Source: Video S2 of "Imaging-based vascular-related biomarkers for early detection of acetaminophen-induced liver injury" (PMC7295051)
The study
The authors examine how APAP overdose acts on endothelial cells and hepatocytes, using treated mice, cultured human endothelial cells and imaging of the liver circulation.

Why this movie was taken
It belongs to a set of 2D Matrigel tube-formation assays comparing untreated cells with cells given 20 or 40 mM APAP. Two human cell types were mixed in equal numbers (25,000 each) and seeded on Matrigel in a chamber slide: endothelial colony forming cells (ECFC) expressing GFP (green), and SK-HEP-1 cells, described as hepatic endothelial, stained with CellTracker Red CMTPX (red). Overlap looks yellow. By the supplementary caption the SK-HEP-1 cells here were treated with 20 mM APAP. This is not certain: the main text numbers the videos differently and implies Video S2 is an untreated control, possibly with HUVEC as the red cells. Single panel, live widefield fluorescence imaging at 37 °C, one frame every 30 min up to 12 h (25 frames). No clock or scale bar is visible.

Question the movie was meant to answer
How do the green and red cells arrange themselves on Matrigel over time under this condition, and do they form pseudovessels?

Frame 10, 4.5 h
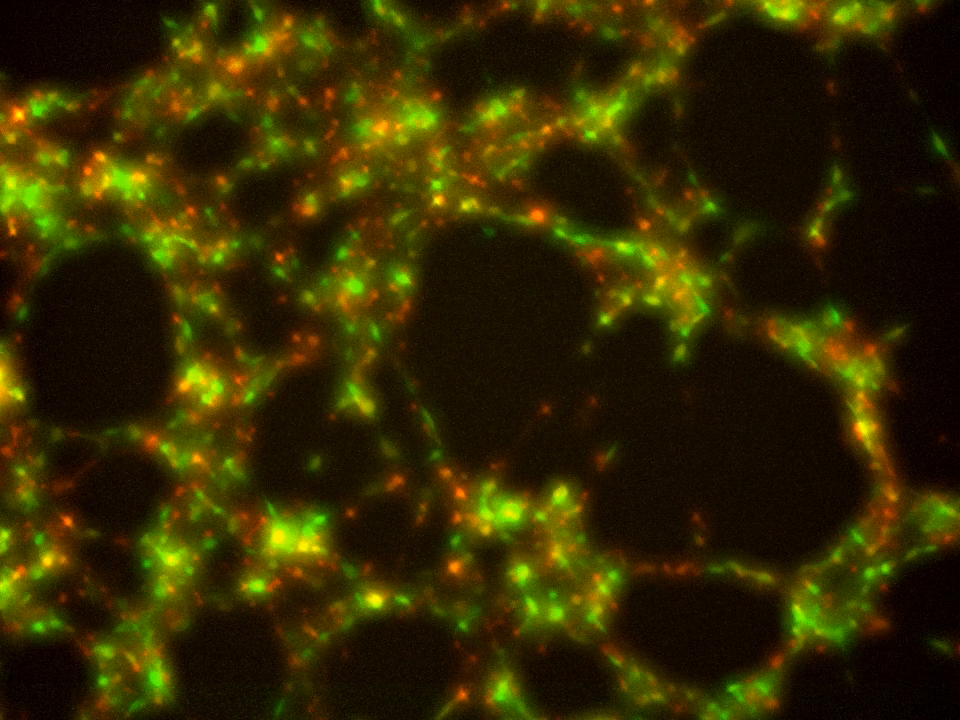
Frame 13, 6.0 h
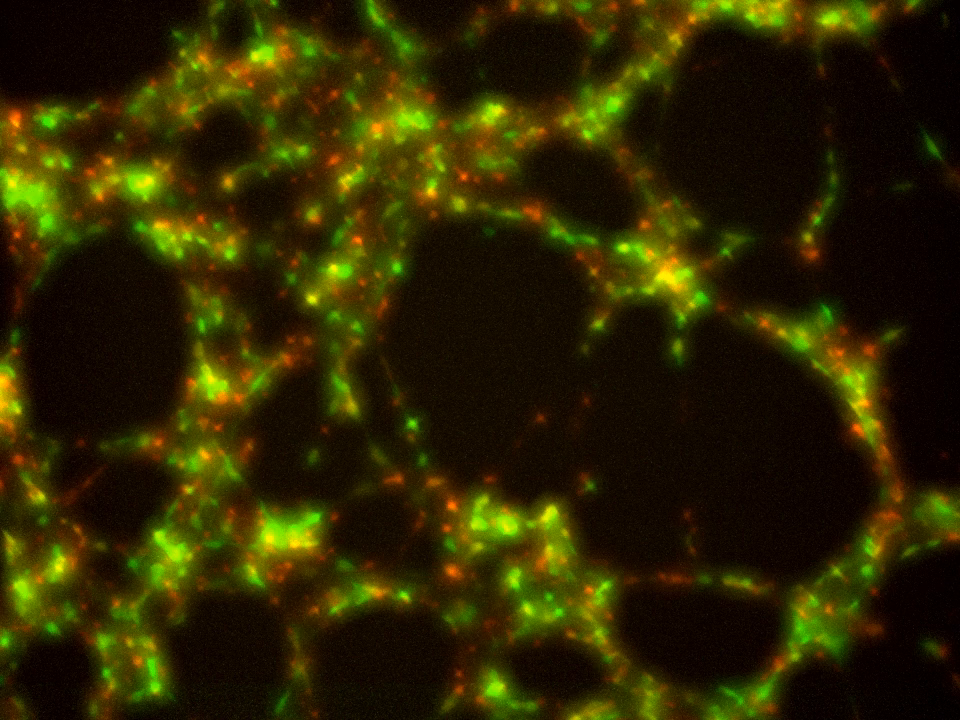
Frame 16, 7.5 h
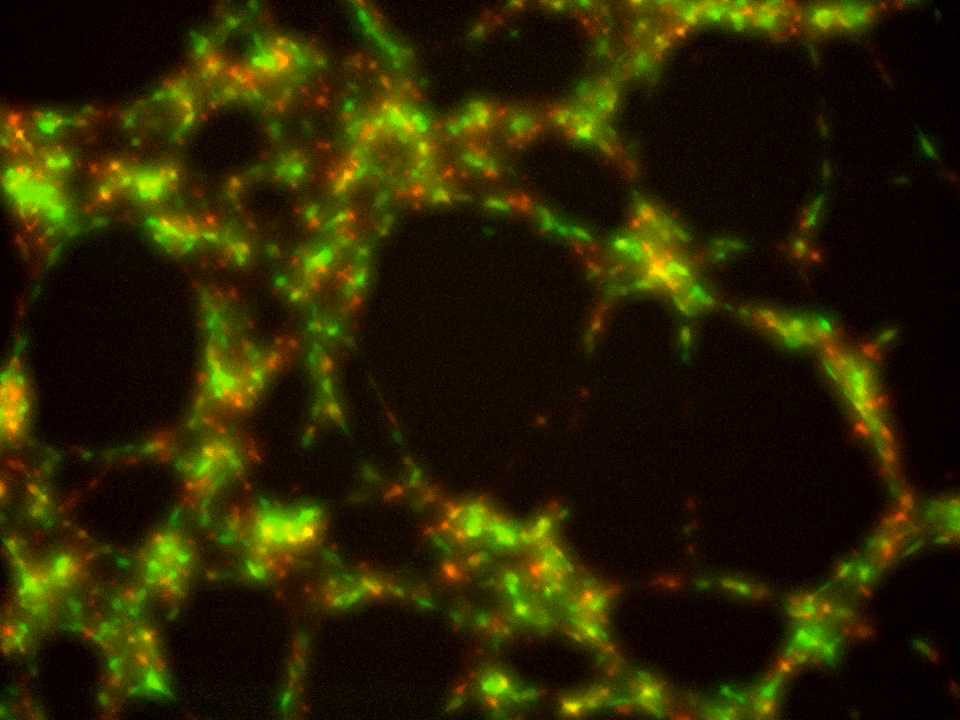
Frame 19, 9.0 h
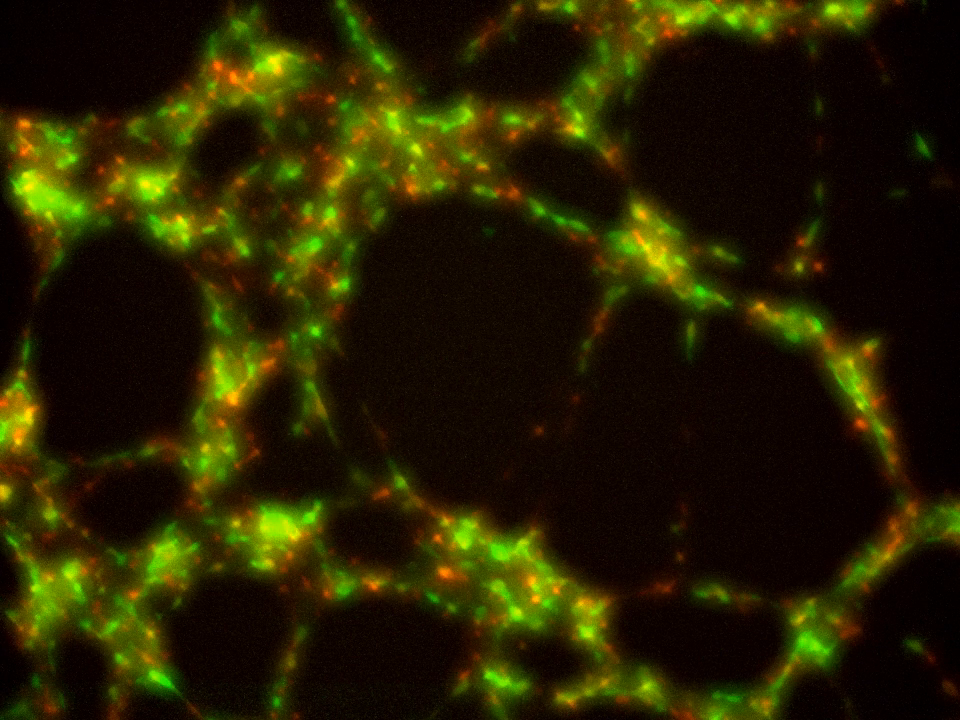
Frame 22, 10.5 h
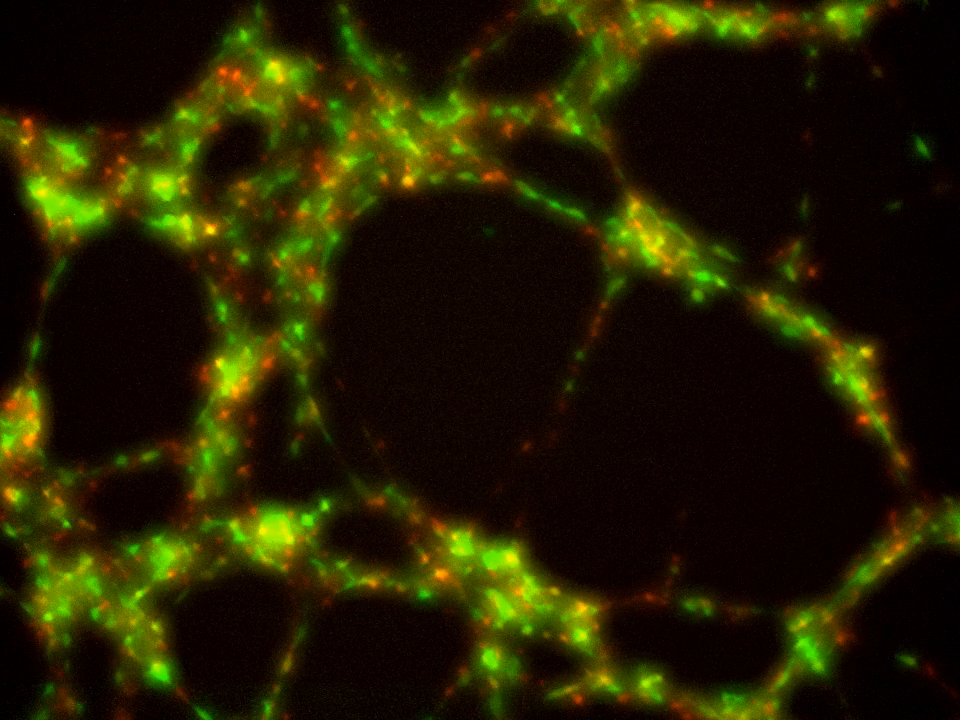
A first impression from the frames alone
GFP-rich nodes with CellTracker-rich webs: possible local sorting inside a mixed network. Frames: from about 4 h, GFP cells at the upper left corner of the left mesh coalesce into a dense, almost purely GFP wedge that lasts to 12 h. The adjoining dim webs (along the outer margin, at the mesh's upper right shoulder from about 9 h, and in the strand below the wedge at 4.5 to 7.5 h) contain mainly small CellTracker cells. This qualifies the summary's statement that the populations do not separate: they share every large band but may partition over a few cell diameters. Established: differences in adhesion or cortical tension can sort mixed cells. Inference: ECFC may cohere or contract more strongly and take the nodes, leaving the other cells in slack webs. Alternatives are chance clustering at seeding, bright GFP hiding dim CellTracker, and fading dye.

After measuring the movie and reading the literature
Green clump is real; sorting not shown
A bright clump of green endothelial cells forms at one corner of the network, but it holds at least as much red signal as the network average, and only a weak, unproven tendency for green cells to lie in the cores of cords is left.

The tests that would settle this, label swap, depth and replicate fields, are not available, so sorting cannot be shown here. What can be checked goes mostly against the first reading.

Endothelial cells on Matrigel pull into cords within hours. The first reader saw an almost purely green clump at the upper left of one mesh, with red-rich webs beside it. The clump exists: green-rich cells enter at the left border at about 3-4 h and are compacted into a wedge that lasts to 12 h. It is the brightest green spot of the field, but not the purest. From 20 to 35 of the 69-91 green peaks at frames 13-25 are as green, and in 5 of 5 frames tested from 9 to 25 the wedge carries red at 1.2-1.6 times the network mean, with red puncta at or above the expected number (visible). Each channel leaks into the other by about a third, and bright green hides red. Of three named webs, one is clearly red-rich, for a few hours, and green cells lie on it too.

Do like cells gather into patches? In this movie the composition autocorrelation at 25-35 um is flat to falling, while planted patches of medium strength raise it; weak ones would be missed. The punctum test is null but insensitive. Patches do grow in two of the six movies, S4 and S6, which match 40 mM panels; much of their contrast is already present at the first frame.

Do green cells take the cores? The raw core-minus-edge green fraction rises from 0.05 to 0.15 here and from 0.07 to 0.15 in S1, the two movies matching untreated panels, with a smaller rise in S4 and none in S3, S5 or S6. It keeps its sign under all crosstalk settings. It disappears when cords are outlined in green, and shrinks to 0.022+/-0.018 when dye brightness is matched; but a planted weak enrichment shrinks similarly. A weak core bias is therefore neither shown nor excluded. I give it 28%.

Best explanation: a patch of bright ECFC compacted with the network, its purity exaggerated by display. Its chance origin is inferred.

The source paper counts nodes and vessels and reports nothing on composition. Its Figure S6A control appears to be this field, so the movie is most likely untreated HUVEC plus ECFC and no drug effect can be read from it. Adhesion-driven sorting is known in other systems; I found no report for ECFC with HUVEC on Matrigel.

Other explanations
1. Weak enrichment of ECFC in cord cores without domains (about 30%, can coexist with the chance wedge). For: raw rise in 2 of 2 movies matching untreated panels, at all 5 crosstalk settings in S2, and 4 of 5 clearly in S1 (uncorrected 0.043 to 0.080 as well, so same sign in all 5); also with a red-only mask (-0.069 to +0.069; S1 -0.043 to +0.061); matched rise about +0.04 and +0.03, roughly 2 and 1.4 standard errors. Against: with a green-only mask +0.012 in S2 and -0.012 in S1; thicker cords, haze and uneven dye loss predict the same.
2. Like-with-like domains by differential adhesion or tension in this movie (about 5%). For: wedge looks cohesive. Against: autocorrelation flat to falling; red in wedge. The punctum test is null (0.004, z 0.5) but insensitive: planted relabelling of 30% gave only z 1.5, 50% gave z 7.3.
3. Red dye fading alone (about 10%). For: red mean down about 45%. Against: channels were rescaled every frame, so only spatially uneven loss would act; not tested.
4. Drug-related segregation. Not applicable to S2 (matches the untreated HUVEC panel). In S4 and S6 domains do grow: 15 px autocorrelation 0.486 to 0.565 and 0.450 to 0.511, which goes against a blanket 'no sorting' statement. But the matched contrast in both is already there at 0 h (0.109, 0.064), rising in S4 (to 0.151+/-0.020) and falling in S6 (0.039), and punctum tests are null there. Dim, dispersed red cells left behind while green clumps is the likely reading; untested.

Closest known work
Nearest opened: PMC6315484 (passages), CellTracker-labelled MSC populations and endothelial cells in 3D spheroids; osteogenic and chondrogenic MSC segregate, discussed under differential adhesion. Same: mixed labelled cells and a sorting question. Differs: 3D, no ECFC/HUVEC pair, segregation quantified. PMC9600603 (passages): HUVEC on Matrigel versus MSC co-culture; no mixed endothelial sorting in the passages seen. Abstract only: PMC3925315 (less adhesive cadherin-null cells envelop wild type) and PMC8389523 (simulated adhesion sorting gives growing domains). Six searches (20, 21, 27, 28, 29, 36) found no study of ECFC/HUVEC partition between cord cores and edges on Matrigel. Left as new, if real: only a weak core-edge bias between two endothelial types.

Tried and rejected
Label swap, confocal depth and replicate fields cannot be run, so the claim's decisive tests are missing. Like-neighbour excess at 8-16 px is negative (-0.05 to -0.10) in the movies shown; judged a detection effect because same-channel spots exclude each other. At 16-32 px null but insensitive. Green fraction by density quintile steepened (0.44-0.55 to 0.40-0.62), but selecting on brightness favours the channel with the brighter tail, and the punctum version did not steepen (0.27-0.45 to 0.34-0.48). Replaced by edge-to-core geometry, crosstalk variants with tile bootstrap, red-only and green-only masks and quantile matching. The mask alone flips the sign at 0 h (-0.069, +0.154). I first took the drop after quantile matching as evidence against enrichment; the planted control shows that it is not decisive, so that argument is withdrawn. Saturation minor (red >=250 in at most 0.44% of pixels, green 0). Cells could not be tracked at 30-min intervals in a contracting network.

